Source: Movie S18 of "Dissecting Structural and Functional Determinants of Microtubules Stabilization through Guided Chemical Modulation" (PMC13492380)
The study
The authors make paclitaxel (PTX) derivatives, measure the structure of microtubules stabilised with them, and test how motor proteins and the neuronal protein Tau interact with these microtubules, in cells and with purified proteins.

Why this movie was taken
It is one of a set comparing Tau binding on microtubules stabilised in different ways. No cells are present. Microtubules of porcine brain tubulin (2% biotin-labelled, no fluorescent label) were polymerised with PTX already present ("PTXpre") and fixed to a coverslip at room temperature. Purified Tau441 tagged with mCherry was added at 10 nM and filmed by TIRF microscopy; orange should be Tau-mCherry (the colour is not explained). The methods say Tau was injected just after the first frame; whether this file begins before or after that is unclear. Single panel, one frame every 7 s; printed clock 00:00:00 to 00:03:58 (about 4 min). Scale bar 5 µm.

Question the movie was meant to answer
How does Tau at this concentration distribute along microtubules assembled with PTX, and does this change over time?

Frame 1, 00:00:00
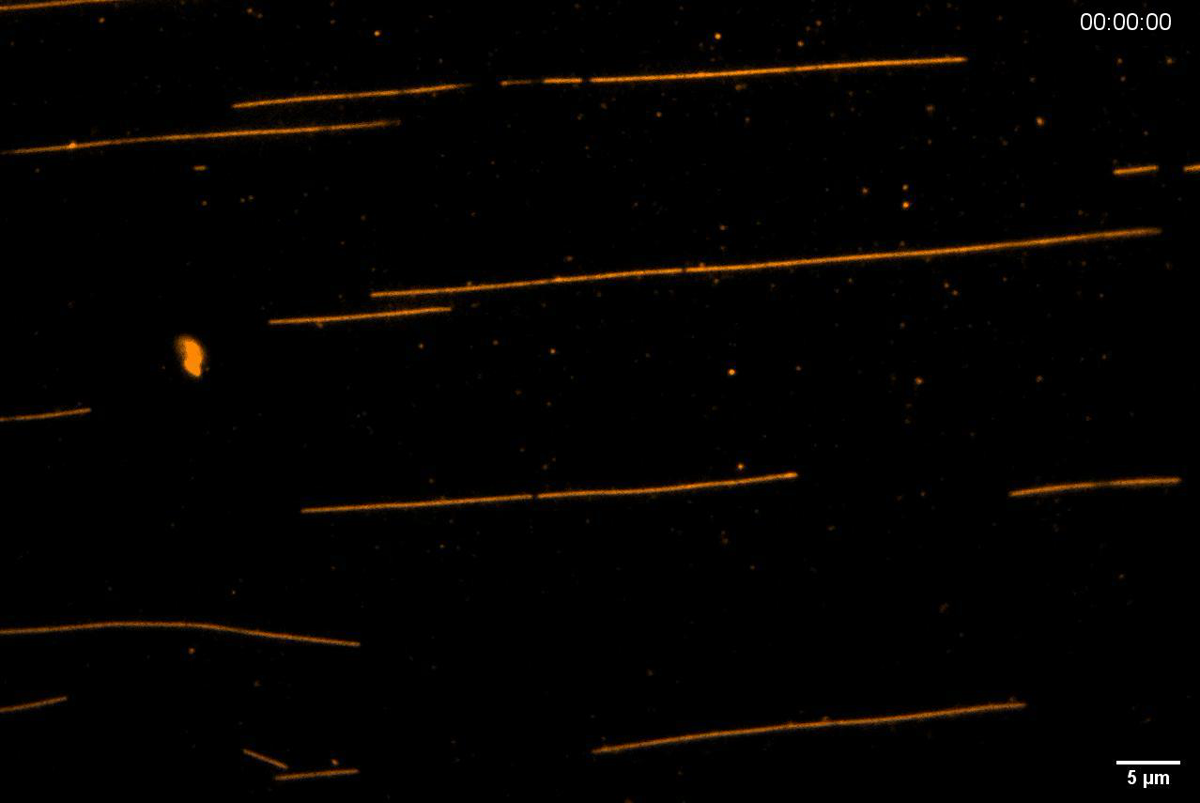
The system is a reconstituted microtubule–Tau surface. Hollow polymers of brain tubulin, attached to the glass with paclitaxel bound, carry Tau441-mCherry, a largely disordered neuronal protein whose repeats are known to bind along protofilaments. In other studies Tau either diffuses singly on the lattice or assembles cooperatively into dense envelopes with sharp edges. Paclitaxel expands tubulin spacing reversibly: Tau can displace the drug, compact the lattice and form envelopes, which it does poorly on irreversibly expanded GMPCPP lattices (PMC13619133).

Tau already coats most of every filament at clock zero, so its first binding lies before this file. The paper's movie labelled S17 shows these same microtubules earlier: bare at first, then dotted with Tau patches that lengthen and merge over four minutes. Here the bright stretches are therefore most likely envelopes close to meeting, and the short dark gaps in the uppermost and long central filaments are lattice they have not yet covered. The gap in the middle filament appeared in that movie while Tau coated both sides, so it may be a break instead. Since S17 carries a different lattice and dose label, one label must be wrong, and the Tau level here may exceed 10 nM. The scattered puncta are probably Tau stuck to glass, and the large body an aggregate.

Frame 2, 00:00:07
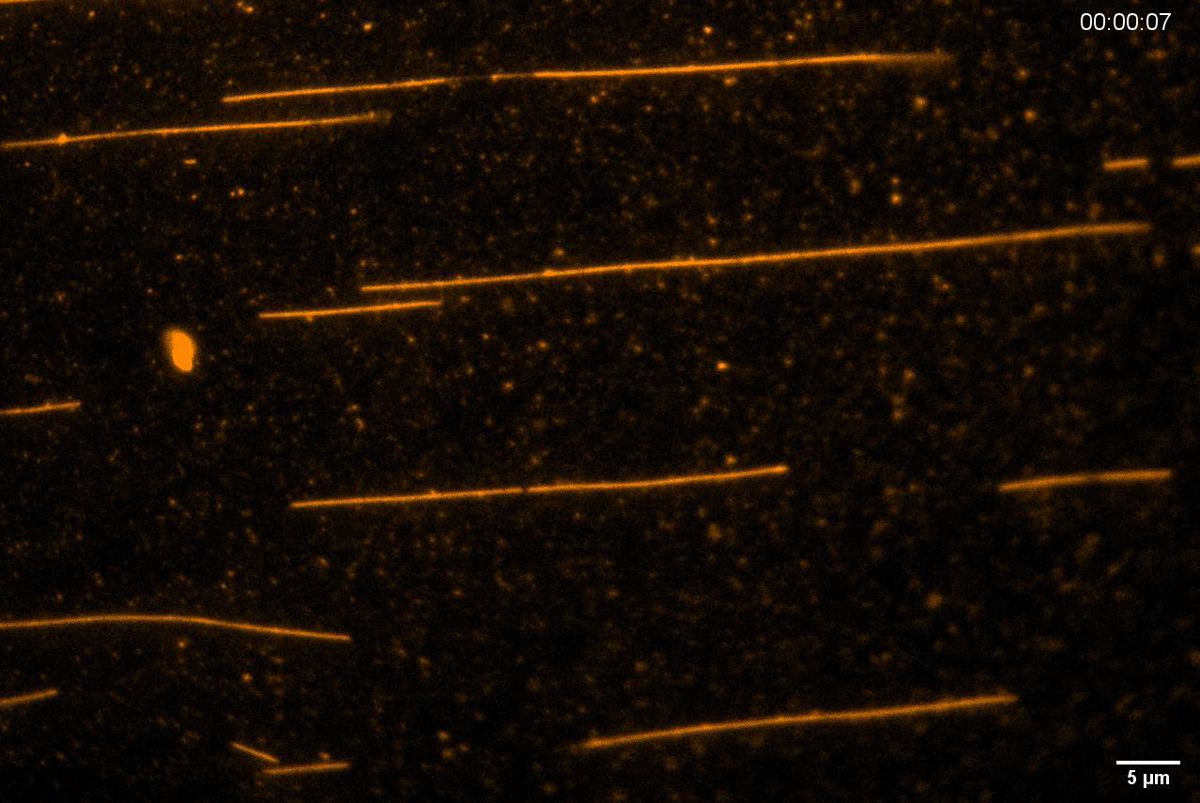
More soluble Tau-mCherry has probably just entered, on top of the coat the microtubules already carried: within 7 s the nearly empty glass and solution fill with faint puncta, most likely Tau molecules or small clusters passing through or sticking within the evanescent field. The whole field also jumps by about 1 µm and softens, as expected if the chamber was disturbed during injection.

On the lattice, Tau closes the last short gaps between bright stretches. The narrow gap in the long central microtubule and the roughly 0.6 µm gap in the uppermost one both disappear, and the central site now matches its flanks. This is probably the final merging of neighbouring envelopes, helped by the extra Tau, because softer focus alone would not bring the gap up to full brightness. The gap in the middle filament stays, as a break would. The longer dim stretch of the uppermost filament gains some Tau but remains well below its neighbours. Blurred tips on two upper filaments suggest loosely anchored ends swinging in the fluid.

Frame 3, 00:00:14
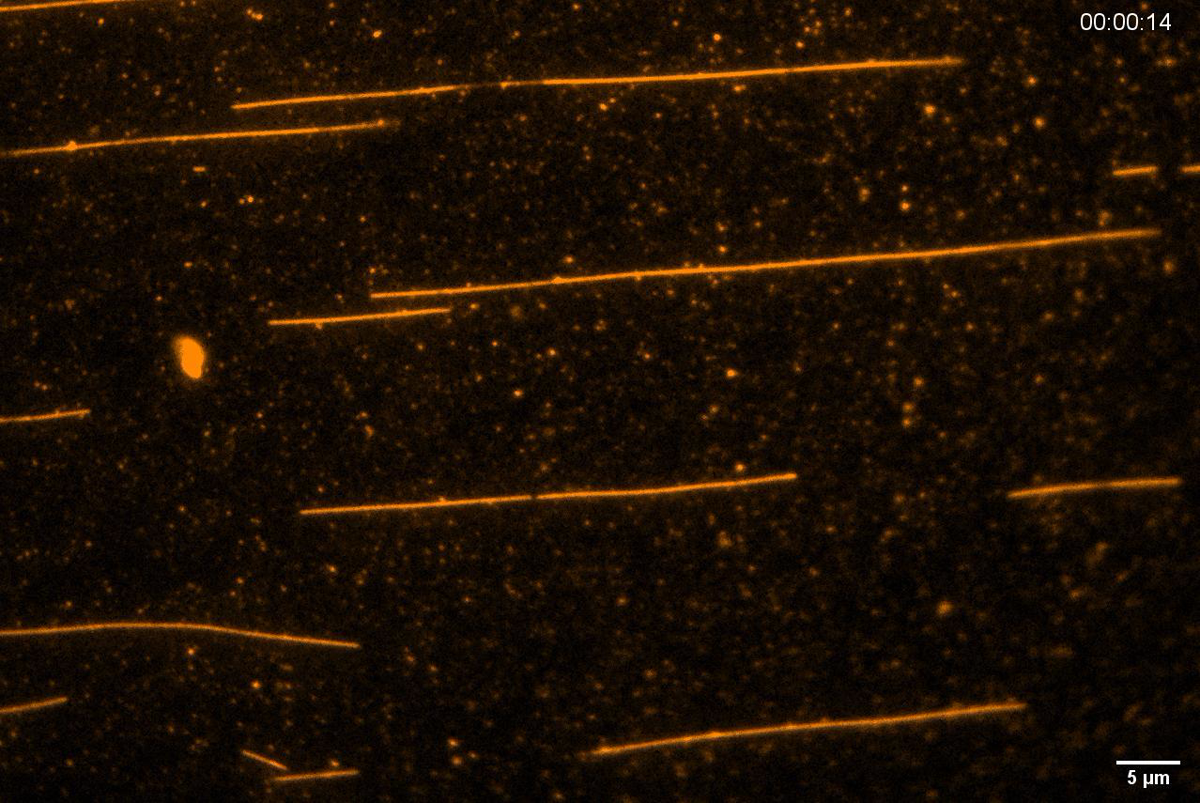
Tau-mCherry is now a continuous coat along almost all of the lattice, and this interval adds a little brightness rather than new coverage. The filaments brighten by roughly 5–15%, most on the side of the field that had been blurred, so recovering focus probably contributes alongside further binding. No dense patch appears and no boundary moves, as expected once neighbouring envelopes have met. Part of the brightest signal is near the display limit, so a further gain could be hidden.

The uppermost microtubule keeps a dim stretch of about 7 µm, split by a brighter spot. Tau there rises only slightly, to about a third of the flanking level on one side of the spot and half on the other, so it does not become part of the dense coat. Its edges stay put, unlike those of a spreading envelope. The same filament's blurred far tip sharpens as it settles closer to the glass. The gap in the middle filament persists despite Tau all around it, favouring a break.

Many more puncta are resolved between filaments. Most already-visible ones keep their places, so they are probably Tau stuck to glass, while others are newly seen.

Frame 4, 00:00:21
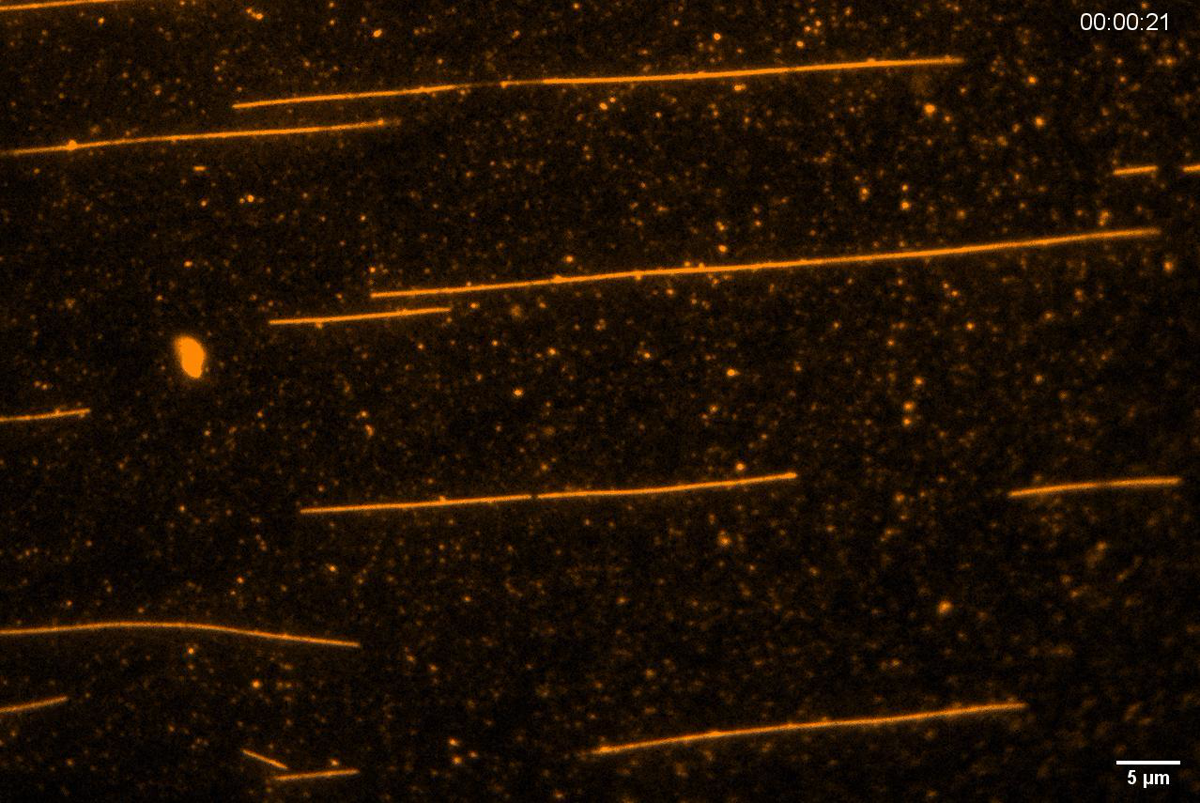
Tau's dense coat on the microtubules changes little over these 7 s: no new patch appears and no boundary moves along the lattice. Filaments on the side of the field that had been blurred still brighten by roughly a tenth while the others gain only a few per cent, so much of this rise is probably focus settling rather than new binding. A dense coat with no uncovered lattice beside it has little room to spread, although exchange of Tau with solution cannot be seen here and a nearly saturated display could hide a small gain.

The field drift has almost stopped, so puncta can now be matched one to one. Over nine in ten stay in place, strengthening the view that they are Tau stuck to the glass. Others are newly visible, which could mean more Tau is adhering, but sharper focus would look similar.

The gap in the middle microtubule remains dark, again favouring a break. The dim stretch of the uppermost microtubule gains no further Tau relative to its flanks, and the dense coat on either side does not advance into it.

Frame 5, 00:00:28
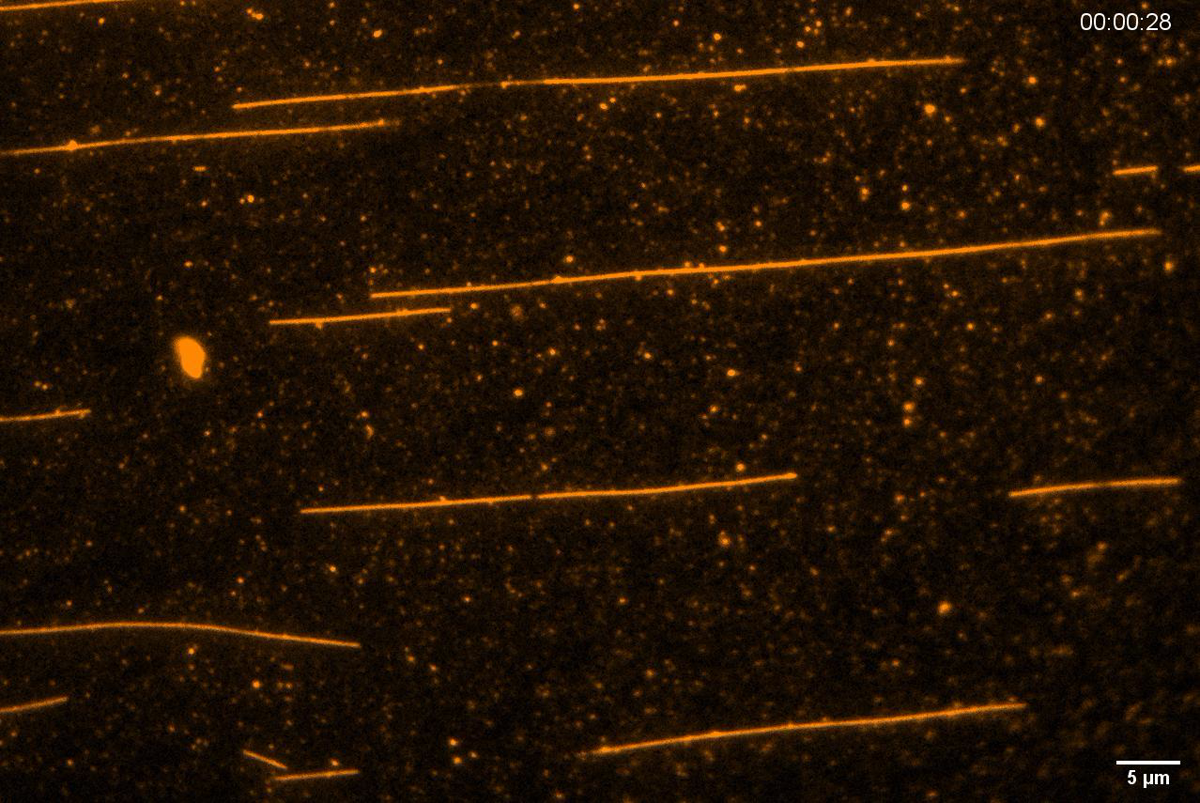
Tau's coat on the paclitaxel-built microtubules did not visibly change over this interval. Every filament keeps its length and its dense line of Tau-mCherry, and no new patch or moving edge appears. This does not argue against envelopes: once neighbouring ones have merged along a filament, no edges are left to move, and a steady line is what remains. A nearly saturated display could still hide small gains.

The field is now nearly still, which makes the background informative. About nine in ten puncta between microtubules stay in place, as Tau stuck to the glass would, while some of the faintest differ between the two frames. Those may be Tau molecules briefly landing and leaving, but they are close to the noise. The break-like gap in the middle microtubule stays dark. The dim stretch of the uppermost one does not fill further, and it is the one long place where dense coat still borders Tau-poor filament.

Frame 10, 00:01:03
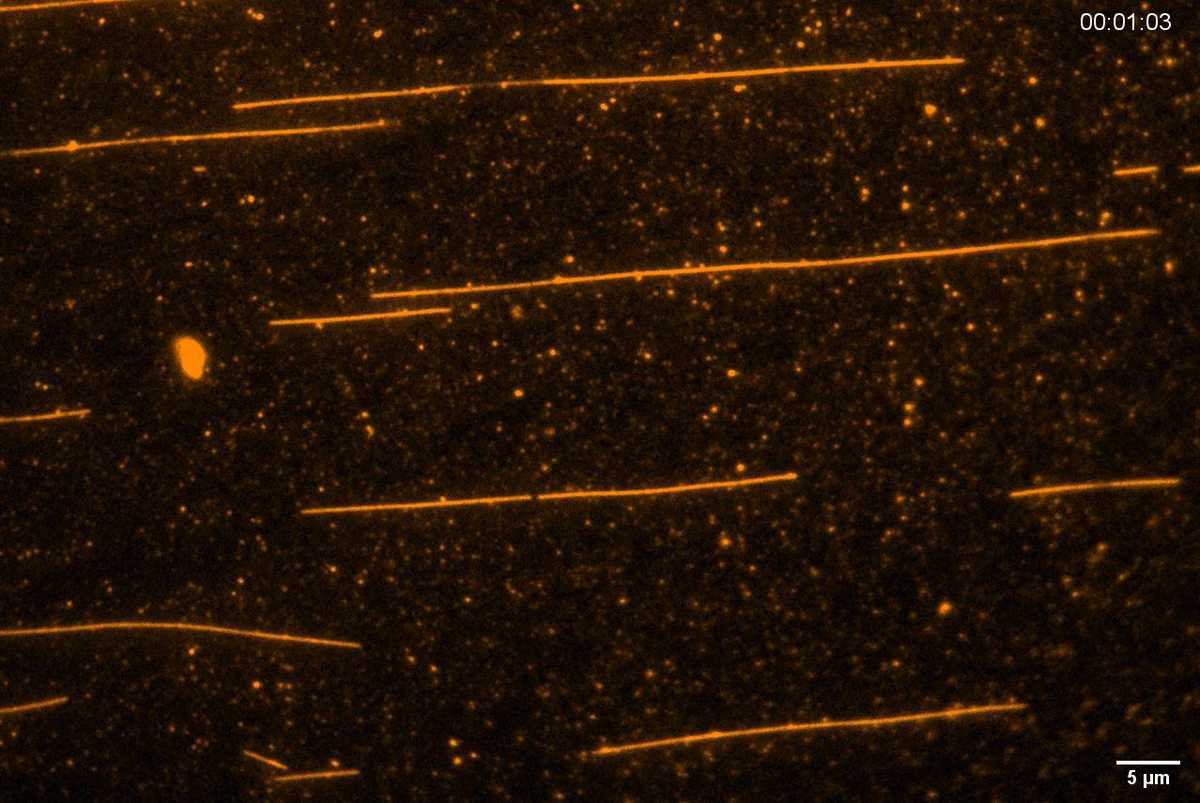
Tau's coat on the paclitaxel-built microtubules holds steady through another 35 s. Each filament keeps its length and its dense line of Tau-mCherry, with no new patch and no boundary creeping along the lattice. Envelopes on paclitaxel microtubules are known to spread over minutes at low nanomolar Tau (PMC13128492), and these filaments passed through that stage before this file, so the quiet now is that of a completed coat rather than of a lattice that refuses envelopes. The Tau signal does not visibly fade, which would fit replacement of bleached or departing molecules, although weak illumination or near-saturation would look the same.

The uppermost microtubule still has its dim stretch, and the dense coat on either side stops at the same two places. Because those edges hold while other gaps closed in seconds, a lasting local difference is likely, perhaps a lattice that resists the dense state or a segment held farther from the glass. The gap in the middle microtubule stays dark, and most bright puncta remain fixed. The far tip of the long central microtubule shifts sideways by about 0.1 µm more than once, so it is not fully held.

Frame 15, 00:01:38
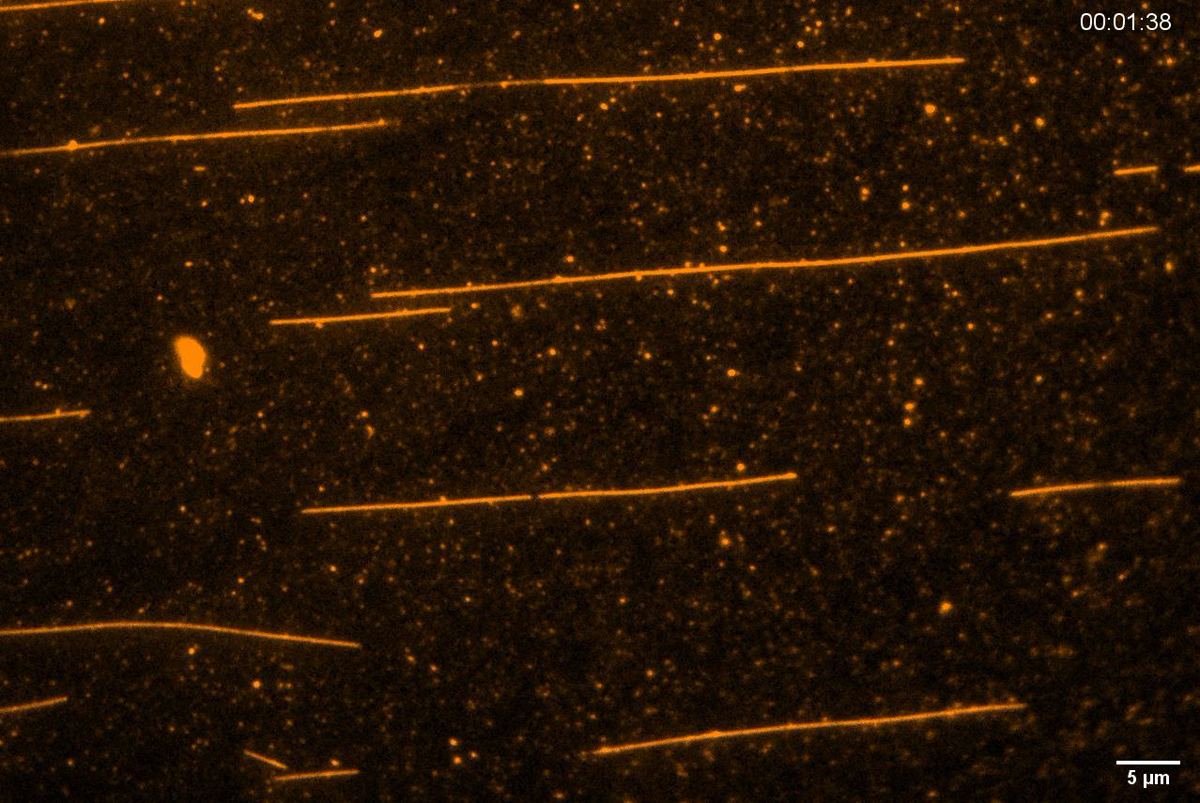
Tau's coat on the paclitaxel-built microtubules stays at its plateau for another 35 s: each filament keeps its length and dense line of Tau-mCherry, and no new patch or moving boundary appears. The lattice also shows no clear loss of subunits from its outer ends, as expected with paclitaxel bound. An even line is what one envelope covering nearly a whole filament would give, and the earlier record of patches merging on these same filaments makes that more likely than simple independent binding, though brightness alone cannot tell them apart here.

The long central microtubule shifts its far end sideways by about 0.25 µm roughly midway through the interval and stays there until its close, while its neighbours hold still. That end is probably loosely tethered and has met another contact with the glass, at least for now. The dim stretch of the uppermost microtubule and the gap in the middle one persist as stable local features.

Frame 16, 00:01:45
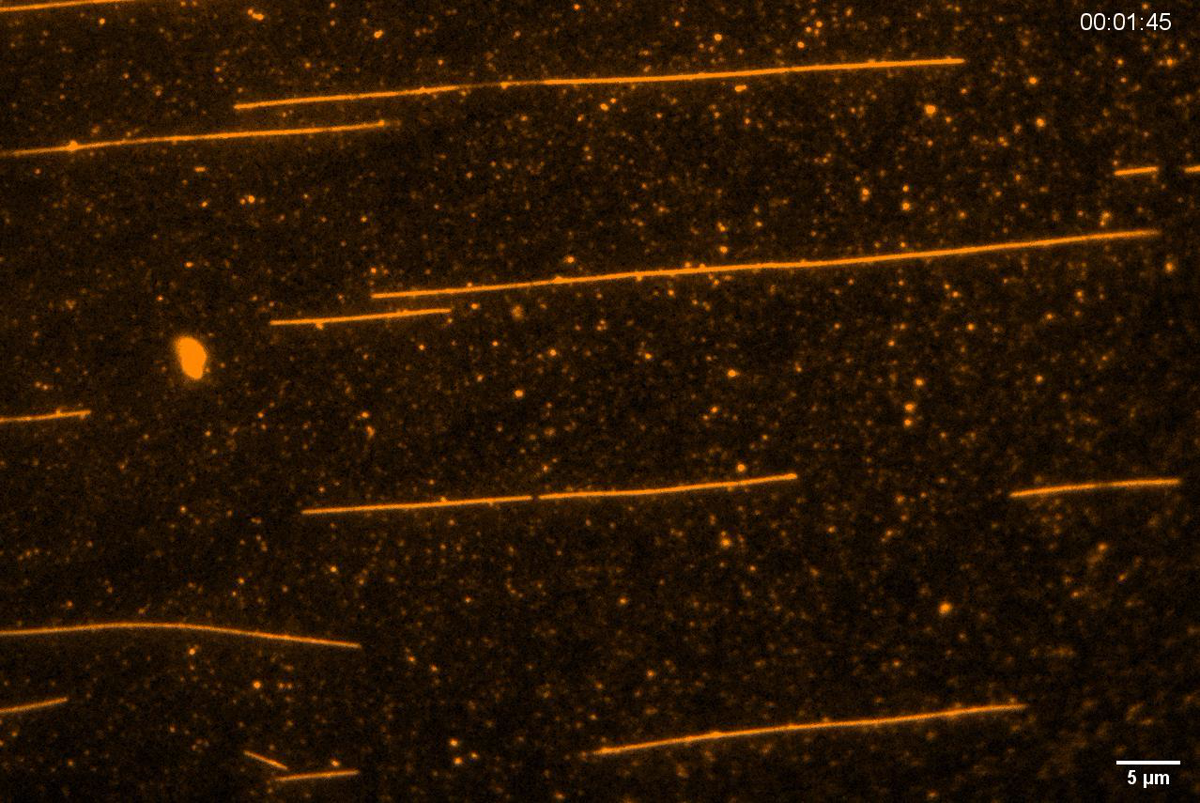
Tau's coat on the paclitaxel-built microtubules remains at its plateau: each filament keeps its length and dense line of Tau-mCherry, with no new patch or moving edge. The gap in the middle microtubule and most puncta stuck to the glass also persist, so this interval adds no sign of Tau redistributing.

The one clear movement is mechanical. The far end of the long central microtubule swings back sideways by about 0.2 µm, beyond the very slight drift of the whole field, while the rest of that filament and its neighbours stay in place. The end is therefore still mobile, probably because the last biotin–surface link lies some way back from the tip and thermal motion or residual flow bends the free segment. Tau stays continuous along the moving segment, so its binding there does not seem to depend on close, fixed contact with the glass.

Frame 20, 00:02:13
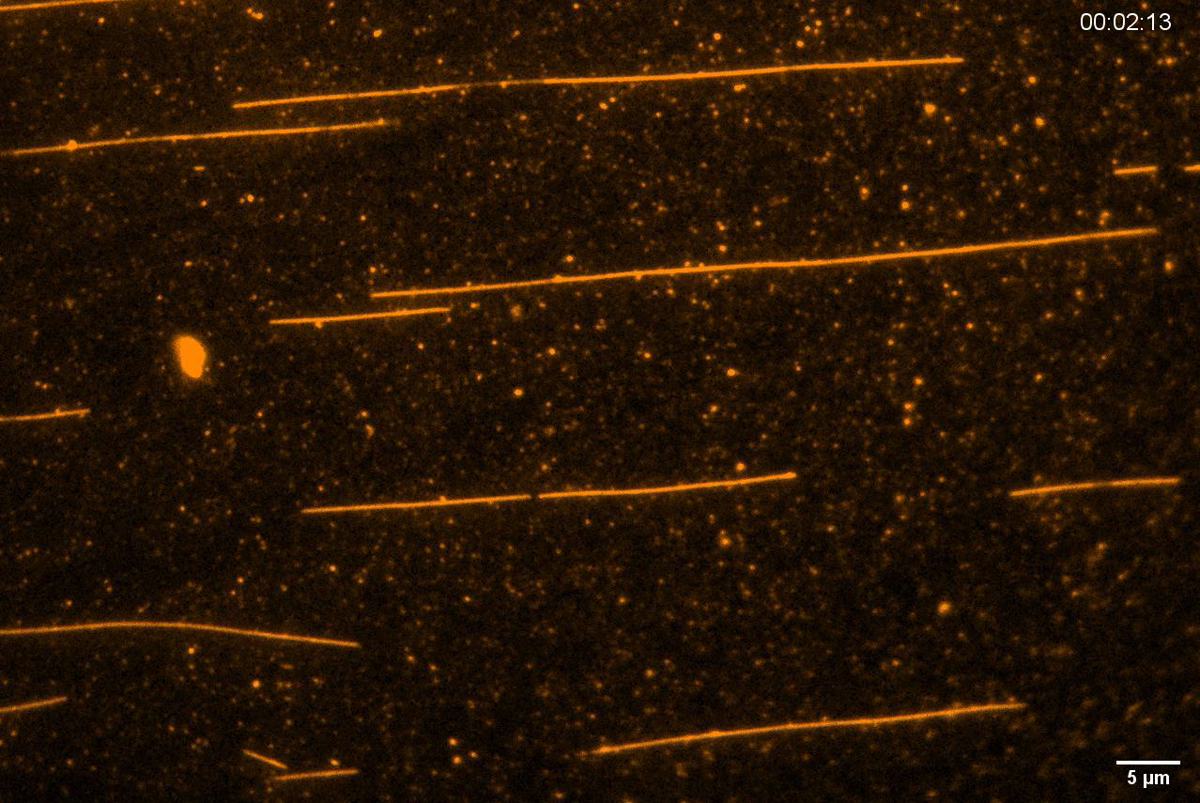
Tau's coat on the paclitaxel-built microtubules does not visibly change over these 28 s. Each filament keeps its dense line of Tau-mCherry, and no new patch or moving boundary appears, so about two minutes of filming show the same plateau since the last short gaps closed. Persistence alone cannot show whether individual Tau molecules are exchanging quickly or staying bound, since both would give the same steady line.

Most brighter puncta, and the small Tau-positive specks beside several filaments, keep their places apart from a very slight shift of the whole field. Specks that neither slide along the lattice nor spread are probably Tau clusters held on glass or at the microtubule edge. The far end of the long central microtubule keeps moving: it swings by about 0.2 µm around 00:01:59 and back by 00:02:13, so its free segment still samples more than one position. The gap in the middle filament stays dark and may be slightly wider, and the dim stretch of the uppermost one persists.

